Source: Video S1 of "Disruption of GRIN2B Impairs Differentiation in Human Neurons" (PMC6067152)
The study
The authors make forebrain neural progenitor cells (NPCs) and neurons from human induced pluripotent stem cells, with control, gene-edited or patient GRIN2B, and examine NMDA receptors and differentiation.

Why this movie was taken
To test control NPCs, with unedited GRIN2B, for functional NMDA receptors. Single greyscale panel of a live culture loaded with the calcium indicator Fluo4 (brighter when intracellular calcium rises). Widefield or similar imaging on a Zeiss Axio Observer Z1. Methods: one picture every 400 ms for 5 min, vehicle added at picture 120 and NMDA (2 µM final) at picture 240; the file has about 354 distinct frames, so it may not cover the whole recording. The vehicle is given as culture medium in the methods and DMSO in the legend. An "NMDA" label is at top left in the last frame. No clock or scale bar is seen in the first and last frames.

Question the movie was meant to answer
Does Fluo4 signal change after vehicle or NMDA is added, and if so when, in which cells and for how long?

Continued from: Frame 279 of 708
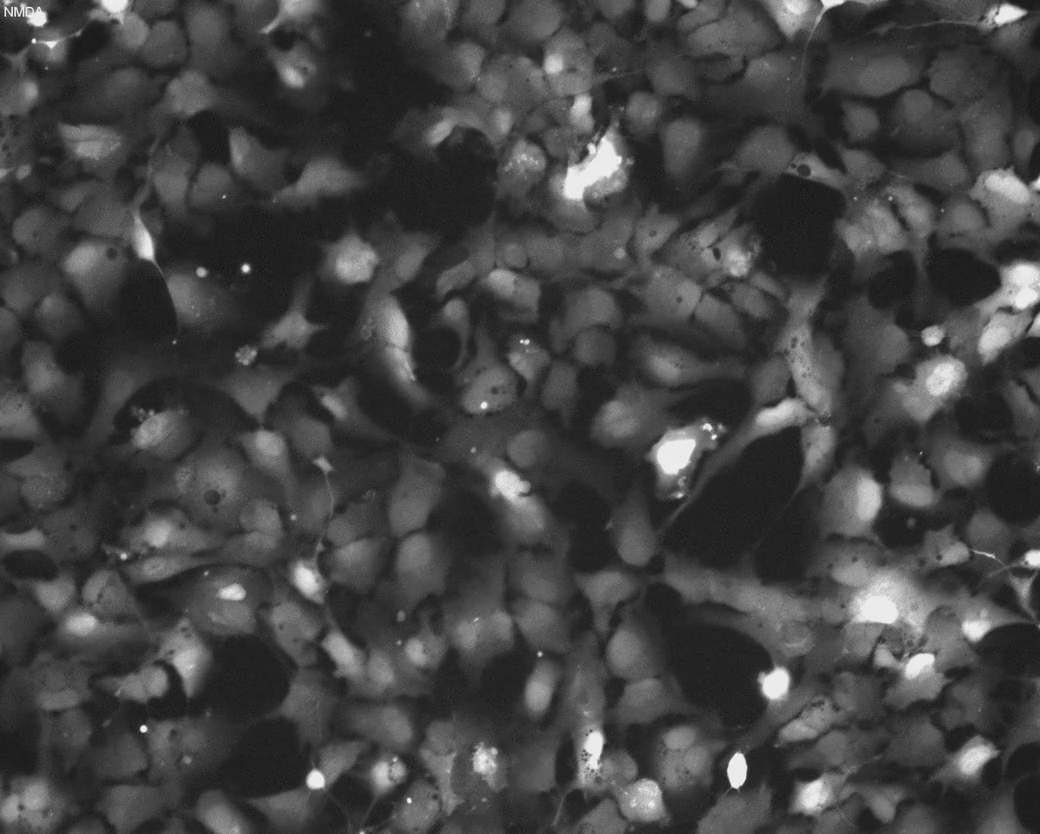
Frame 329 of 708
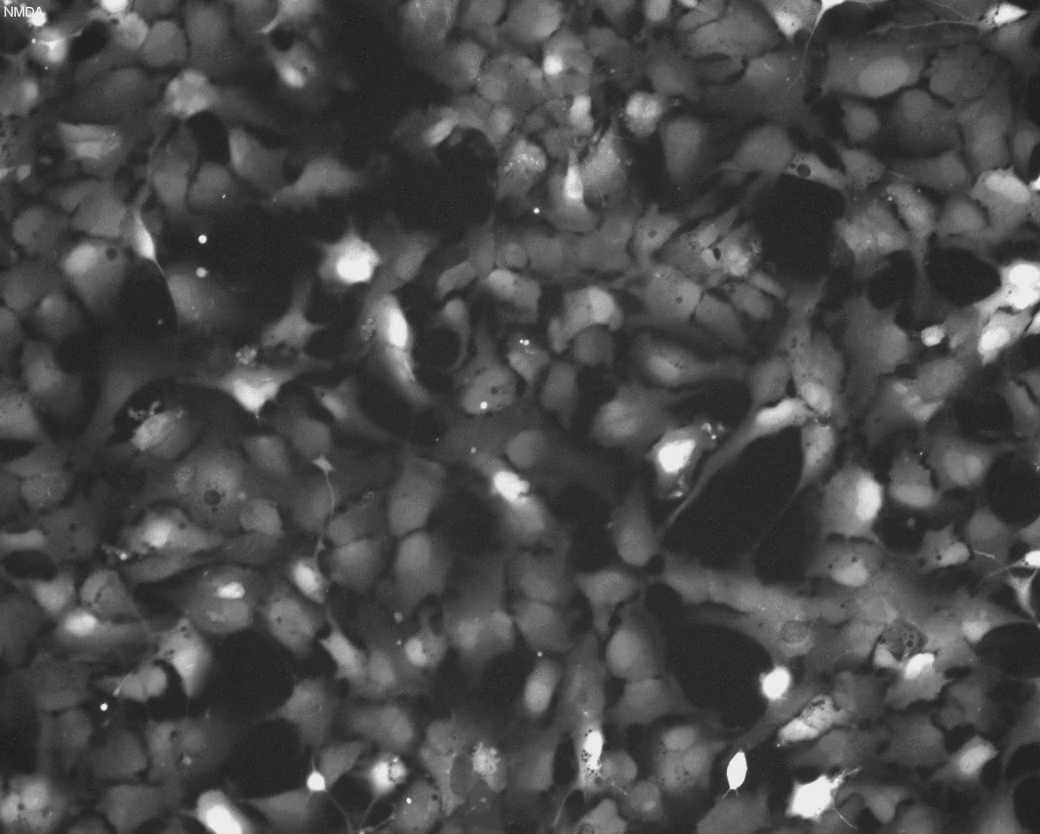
NMDA is still present, presumably, yet the progenitors keep responding as individuals, with transients ending in some cells as others begin. The flattened cell beside the lower gap, having cleared its cytoplasm, now clears its nucleus over roughly 10-15 s, and ends dimmer than it was before NMDA, so its earlier baseline was itself raised. The lumpy upper-middle cell stays saturated for several seconds more before fading, probably as pumps clear calcium.

Meanwhile a rounded cell left of centre climbs to saturation over about 6 s, and a flat, pointed cell below it brightens soon after. Both remain high. A cell at the lower edge saturates and holds, its fine processes becoming visible, so at least one process-bearing cell does respond, though late. Beside the lower-left gap, two touching cells separate and the gap widens, which may be contraction or early loss of adhesion.

Onsets around 20 s after addition, with gradual rises and plateaus, are slower than direct channel opening alone would predict. Store release, store-refilling entry or transmitter from neighbours probably contributes. An NMDA receptor blocker would be needed to separate these responses from spontaneous activity.

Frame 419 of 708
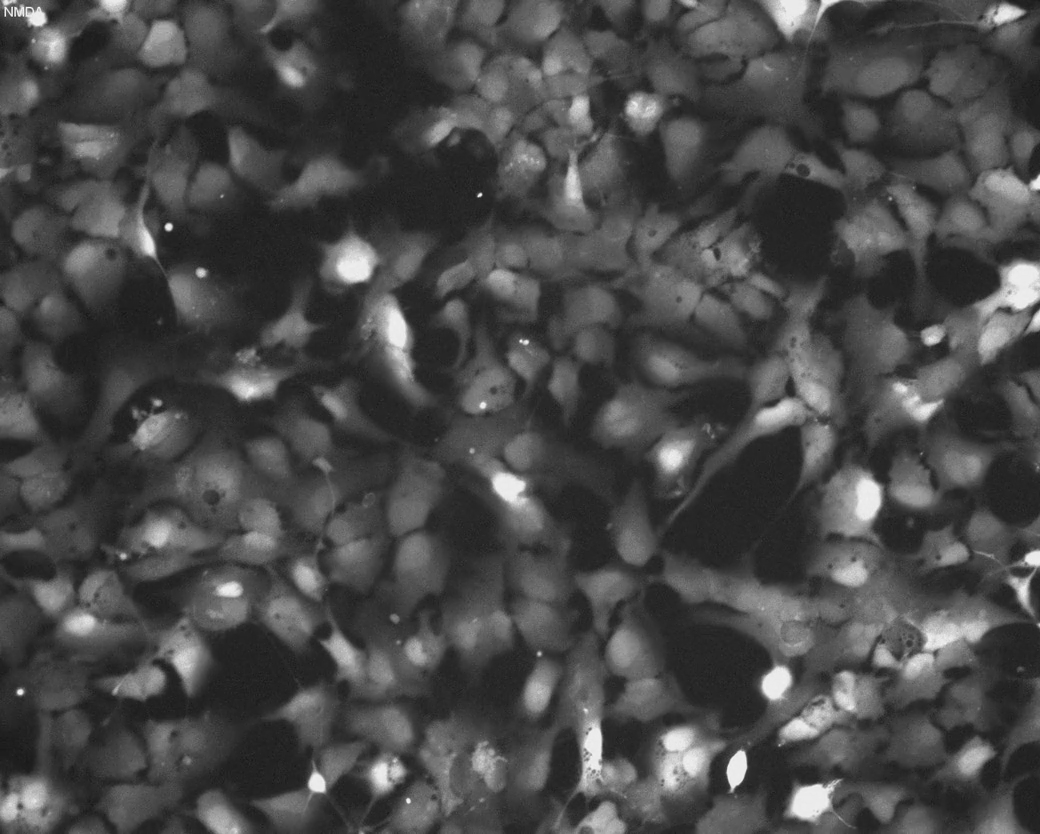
About a minute after NMDA (if one frame is one picture), the progenitors pass through a lull and then restart. The number of clearly raised cell areas drops by about a third in the first half of the interval, then regains its earlier level and more. The bright cell in the middle right loses most of its signal, and the pointed cell on the left also fades. Its rounded neighbour dims by about a fifth and then climbs back to saturation.

A cell beside the large central gap does the same, so these cells can rise again with agonist presumably still present. That argues against lasting desensitization there and suggests cycling between store release and uptake, or renewed transmitter input.

Late in the interval, a broad cell right of the lower gap, several smaller cells near it and a patchy cell higher up brighten. Such loose local grouping could reflect ATP, glutamate or gap-junction coupling, but chance is possible. Onsets this late are probably indirect, or spontaneous activity unrelated to NMDA.

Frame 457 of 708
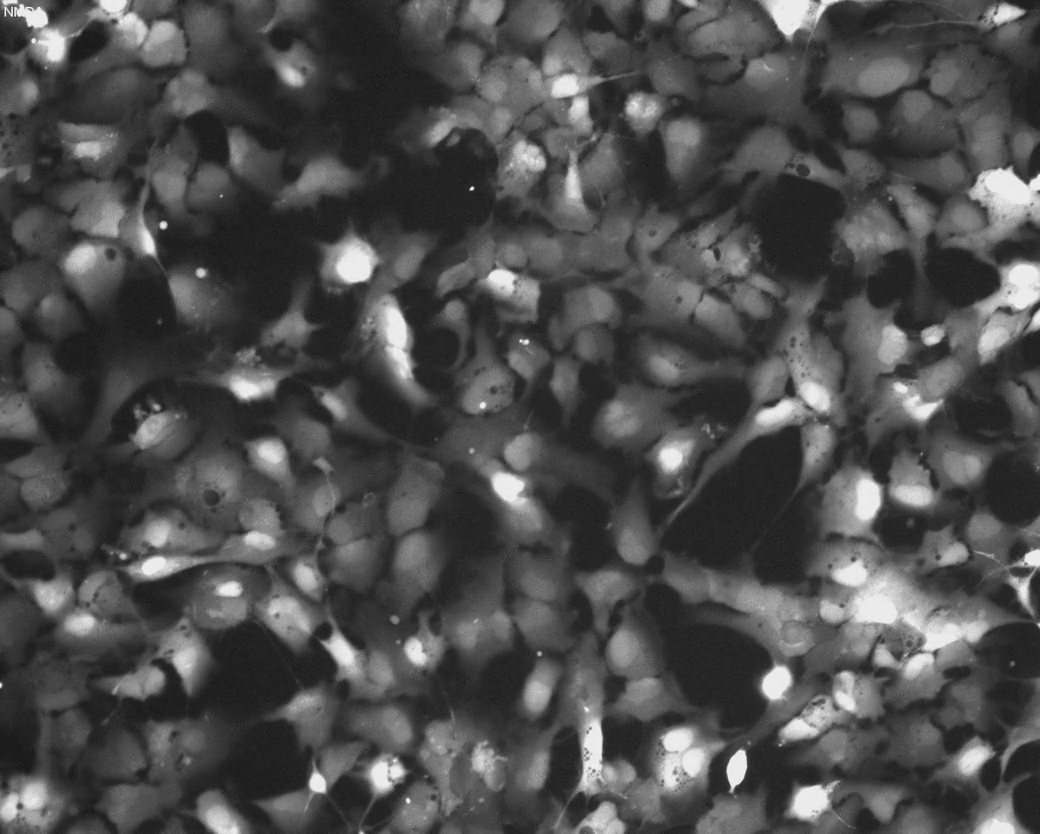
The progenitors are shifting from trading transients to accumulating them: in the roughly 15 s since the last frame (if one frame is one picture), about a quarter of the cell areas sampled across the sheet gain Fluo4 signal and almost none lose it. In the flattened cell beside the lower gap, which flooded at the NMDA step, the nucleus rises to saturation over about 5 s, then the surrounding cytoplasm follows. The thin cytoplasm may simply show less signal, so this order does not prove release at the nucleus.

Other early responders also return: the long, slender cell and the tapered cell on the left brighten again, and the process-bearing cell near the top regains the signal it had lost. A small cell in the upper middle and one at the right edge brighten too.

Nearly 90 s after NMDA, recruitment of distant cells without a wavefront suggests a gradually building drive, perhaps depolarization relieving magnesium block, or accumulating glutamate or ATP. The unlit gaps stay dark, arguing against a general background lift, but cumulative light stress remains possible.

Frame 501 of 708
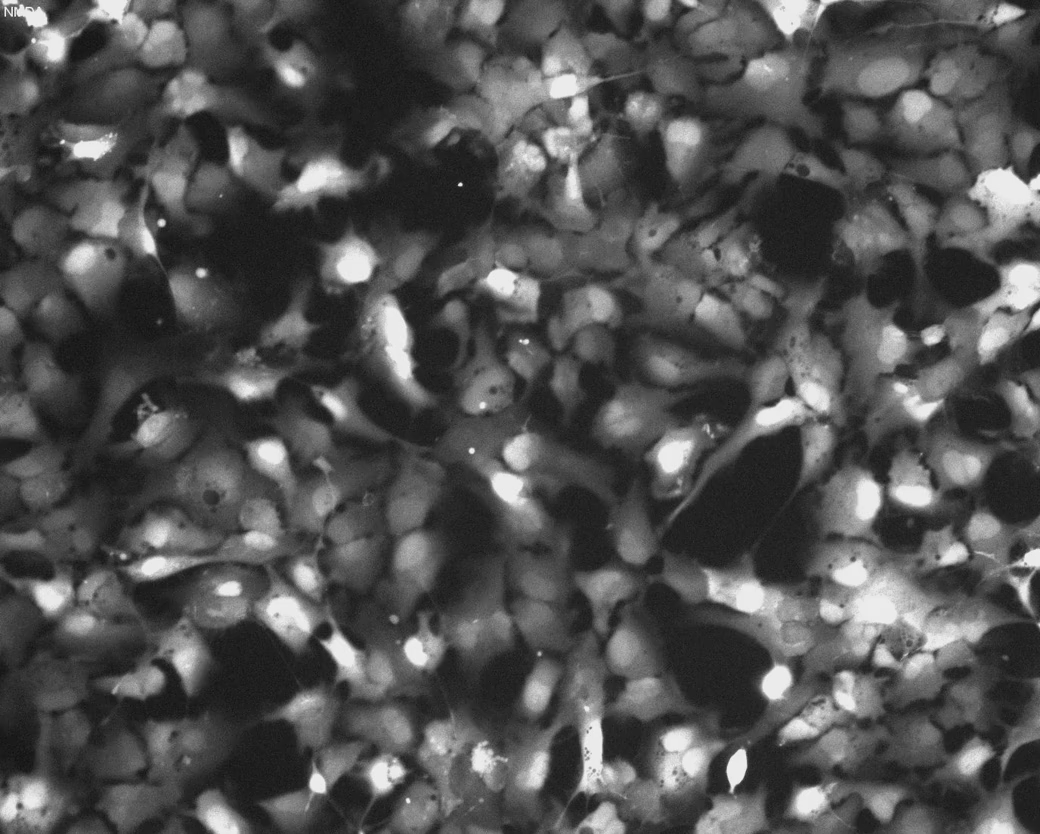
The progenitors keep adding active cells more than 100 s after NMDA (if one frame is one picture), and recruitment far outpaces recovery: about half of the sampled cell areas are now at least a quarter brighter than before NMDA. The clearest newcomer is a spiky cell beside the large upper-left gap: its Fluo4 signal creeps up for about 15 s, then covers the second half of its rise in about 5 s. A slow ramp followed by a steeper rise suggests a threshold, perhaps calcium-triggered release from the endoplasmic reticulum or depolarization opening voltage-gated channels. NMDA receptor current could supply the ramp, but the movie cannot show this.

Other cells rise at different times: the tapered cell completes a second rise early, a small cell near the top midway, and one between the two right-hand gaps late, again without a wavefront. Only a few cells, including one at the lower left, dim, so pumps still restore calcium in some. The star-shaped and elongated cells near the centre stay bright throughout, consistent with sustained entry or repeated release, although saturation would hide oscillations.

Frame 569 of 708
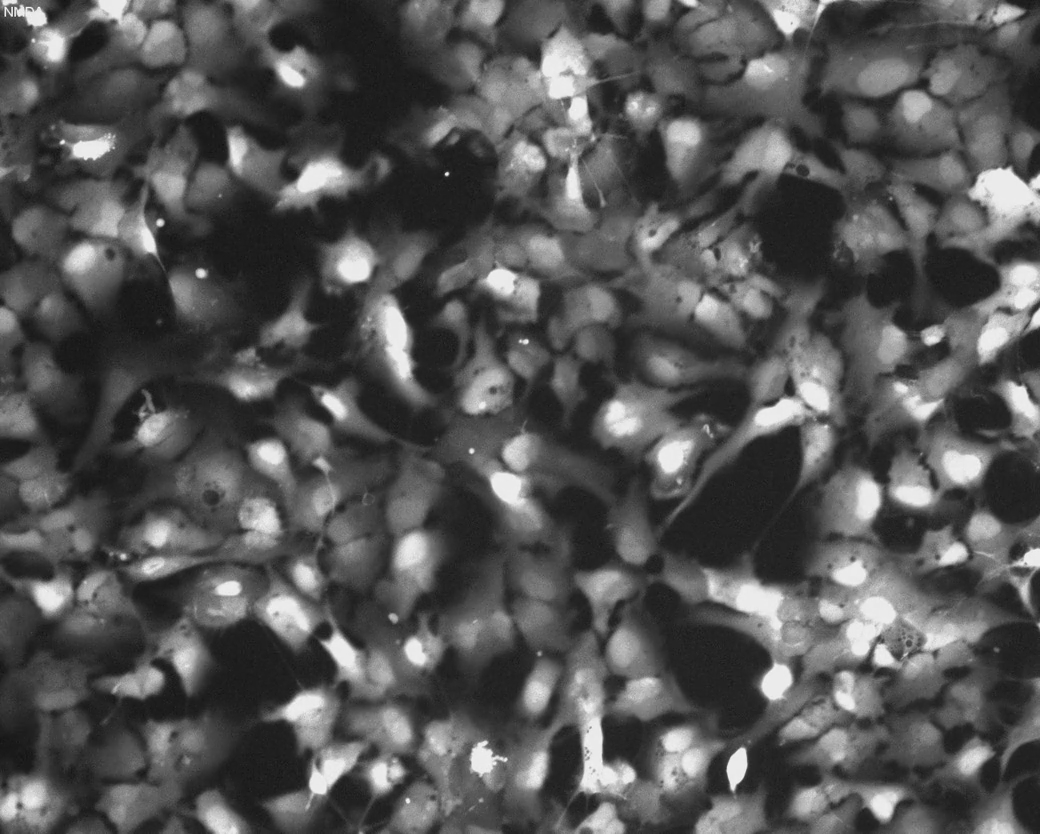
More than two minutes after NMDA (if one frame is one picture), the progenitors still add calcium responses in separate cells, and about six in ten sampled cell areas now stand clearly above their pre-NMDA level. Recovery is plainer alongside them. A rounded cell left of centre climbs gradually through most of the roughly 27 s interval, without the steeper upstroke of the spiky cell. A patchy cell beside the central gap rises similarly. Such creeping gains suggest entry slightly outpacing the pumps, perhaps through NMDA receptors or store-refilling channels, rather than one abrupt release.

A cell at the far right goes from moderate to near saturation in the later part, and a polygonal cell near the top also brightens. Meanwhile the long slender cell on the left falls well below its peak, and the cytoplasm of the flattened cell beside the lower gap dims while small bodies next to it brighten, so neighbours are not locked together.

The remaining four in ten, including many central sheet cells, stay nearer baseline, arguing against a uniform light-induced rise. They may lack enough receptors or still be magnesium-blocked.

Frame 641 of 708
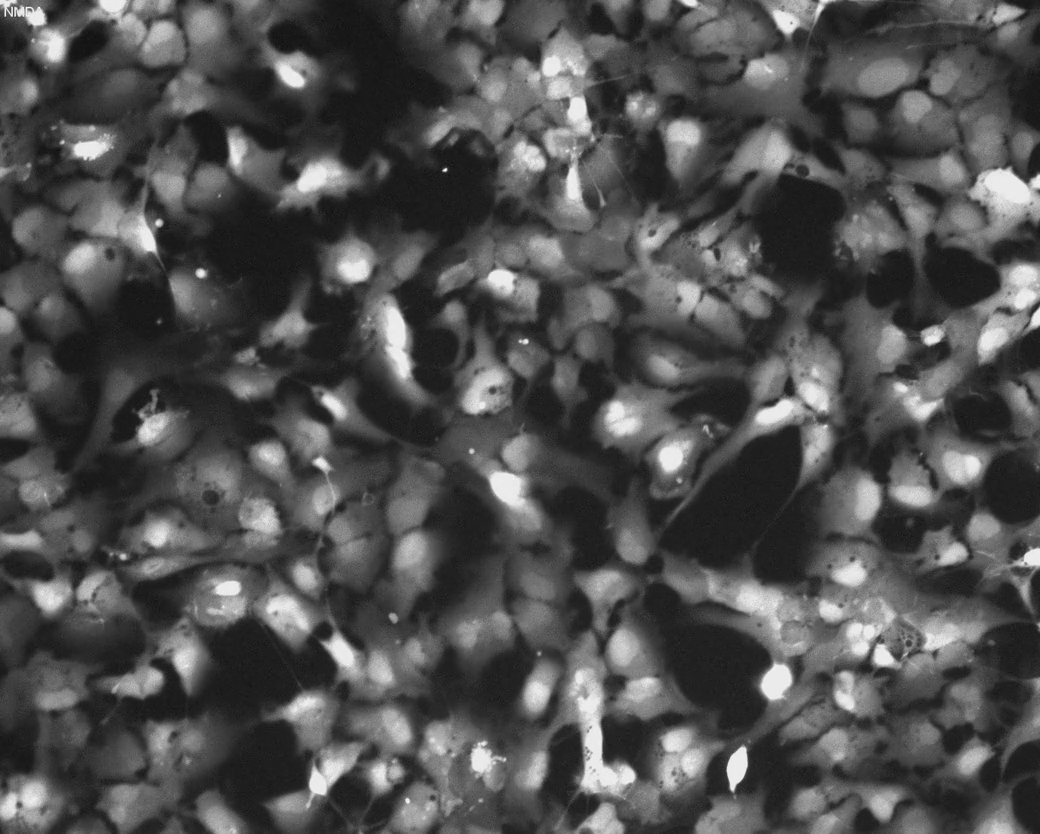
The progenitors are tipping from recruitment to recovery: about 160 s after NMDA (if one frame is one picture), nearly three times as many sampled cell areas lose Fluo4 signal as gain it, though most change little. Around the right-hand gaps, several cells dim steadily over roughly 29 s, without the sharper drop that ended some early transients. In the flattened cell beside the lower gap, the nucleus falls faster, its centre darkening within about 10-15 s while a brighter rim remains, so calcium is leaving the nucleus as well as the cytoplasm. Two cells left of centre also fade.

Pumps and exchangers are probably now outpacing a weakening calcium supply. NMDA receptor desensitization, calcium-dependent inactivation or emptier stores could explain the weakening, but the movie cannot separate them. Photobleaching could contribute, although many dim cells hold their level.

Recovery is not uniform: the elongated cell between the gaps stays near saturation, and a small process-bearing cell left of centre brightens, so individual cells still set their own timing.

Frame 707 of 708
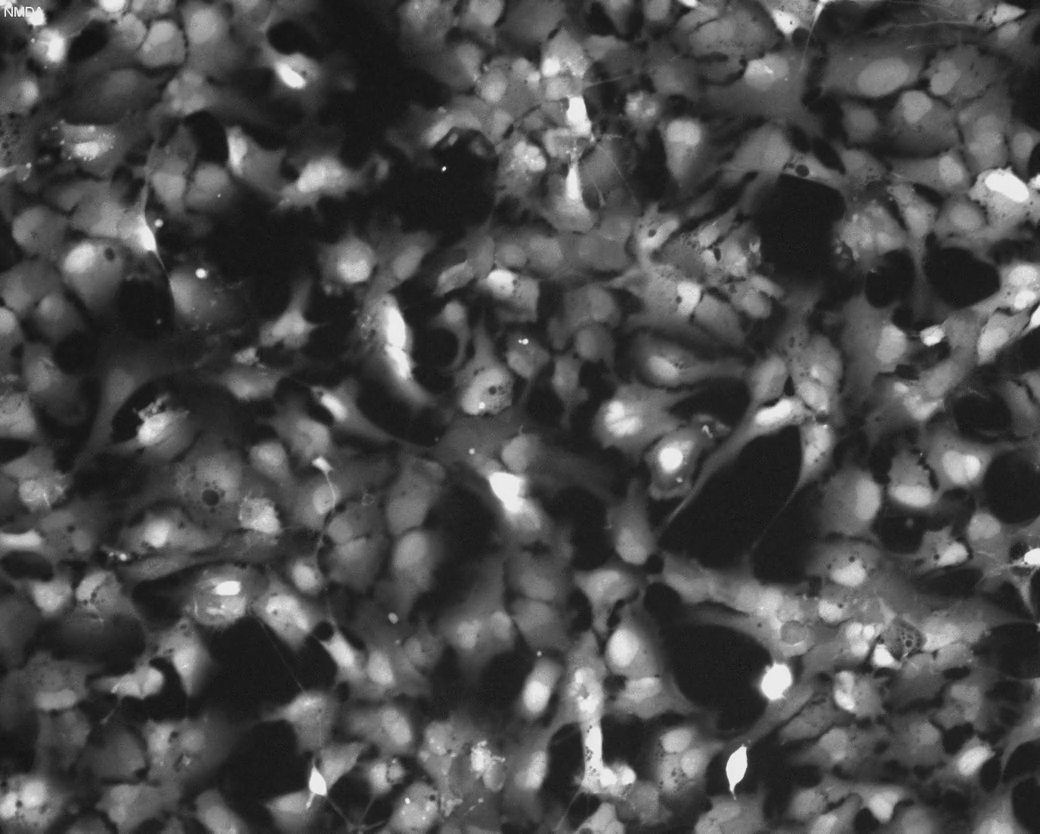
The progenitors keep recovering: over the last roughly 26 s (if one frame is one picture), Fluo4 signal drains gradually from many separate cells and few newcomers replace them. The flattened cell beside the lower gap, a rounded cell left of centre and a process-bearing cell near the lower left dim, while a patchy cell at the upper left falls from near saturation to a speckled remnant, perhaps from dye held in compartments. Pumps are probably still outpacing entry and release, though bleaching may add to the decline.

Recovery is far from complete about 185 s after NMDA: around six in ten sampled cell areas are still clearly brighter than before it. The elongated cell between gaps and a compact cell near the centre remain very bright, and a rounded cell beside the lower gap gains modestly.

Overall, vehicle gave no coordinated rise, whereas NMDA was followed first by brief responses in a scattered minority and then, after a lull, by slower, longer rises in most of the sheet. The prompt responses support functional receptors in some progenitors, with indirect signalling probably driving much of the late phase, but without receptor block the movie cannot prove it.

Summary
Progenitors keep cytosolic calcium low by pumping it out or into the endoplasmic reticulum, so NMDA receptor opening, depolarization or store release can raise Fluo4 signal sharply. Label timing gives 0.4 s per frame number (vehicle 48 s, NMDA 96 s, end 283 s); every second frame was compared, so events are timed to about 0.8 s.

Before NMDA the sheet crept up slowly without a step at vehicle, a flattened cell by the lower gap lost a raised signal, and one attached cell fired a roughly one-minute transient after vehicle. The response to NMDA had two phases. At the NMDA step, two attached cells flooded and a third began to rise within 0.8 s; about one sampled cell area in five rose within 45 s, some for only 10-20 s. After a lull near 145 s, a second, slower phase recruited most of the sheet between about 160 and 230 s, without a wavefront. Nearly all early responders rose again. Recovery had begun by the end, but about six in ten areas were still clearly raised. Receptor entry probably started the prompt responses; release, voltage-gated entry or transmitter may drive the late phase. The compact central cell, bright from frame 1, is weak evidence of sustained response.

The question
Largely answered for timing, partly for cause. Vehicle produced no coordinated rise (frames 121-239), only loose-cell movement, a brief background lift and a single clear attached-cell transient. NMDA was followed at once by rises in a few attached cells (241), a series by 251, new cells at 279 and 329, fewer around 360, then a majority by 501-600. Early rises lasted about 9-30 s at half height; late ones commonly outlasted the movie. Responders included tapered, rounded, broad and process-bearing cells; a little over a quarter of sampled areas never rose clearly. In the day 21 control-neuron movie, by contrast, signal rose across the whole field within about 10 s of NMDA. The prompt, repeated rises support functional NMDA receptors in some progenitors; the low dose (2 µM, against a half-maximal 25 µM in cultured cortical neurons, PMC9496625) may help explain the sparse start. Spontaneous activity, light stress, the delay of the main rise and the lack of a receptor blocker or time-matched untreated culture prevent proof.

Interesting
1. The flattened cell by the lower gap was active before NMDA, lost signal, began to recover late in the vehicle period, flooded in the NMDA step, cleared by 329 to below its earlier level and rose again from about 417. NMDA may boost cells already prone to transients, or reset their rhythm. Confidence: high for the repeat, low for the cause. Test: long baselines, then NMDA with and without the blocker AP5.

2. The sheet-wide rise came more than a minute after NMDA, and in some cells a slow ramp of about 15 s steepened over the last 5 s. This suggests a building drive with a threshold, such as store release or voltage-gated entry. Confidence: high for the delay, moderate for the threshold. Test: remove extracellular calcium, empty stores with thapsigargin, or block voltage-gated calcium channels or ATP receptors, with light-only controls.

3. Some cells changed shape after NMDA. A very bright body near the lower edge shrank in the NMDA step and was spindle-shaped with fine fibres by 279; another became pointed by 457. Cells bordering the lower-left gap parted between 279 and 303, leaving a thin strand and a gap about a fifth wider in area by 360. Calcium-driven contraction, flow or early injury is possible. Confidence: high for the parting, low for the cause. Test: a membrane marker with z-stacks, a death dye, a myosin inhibitor and a vehicle-only culture.

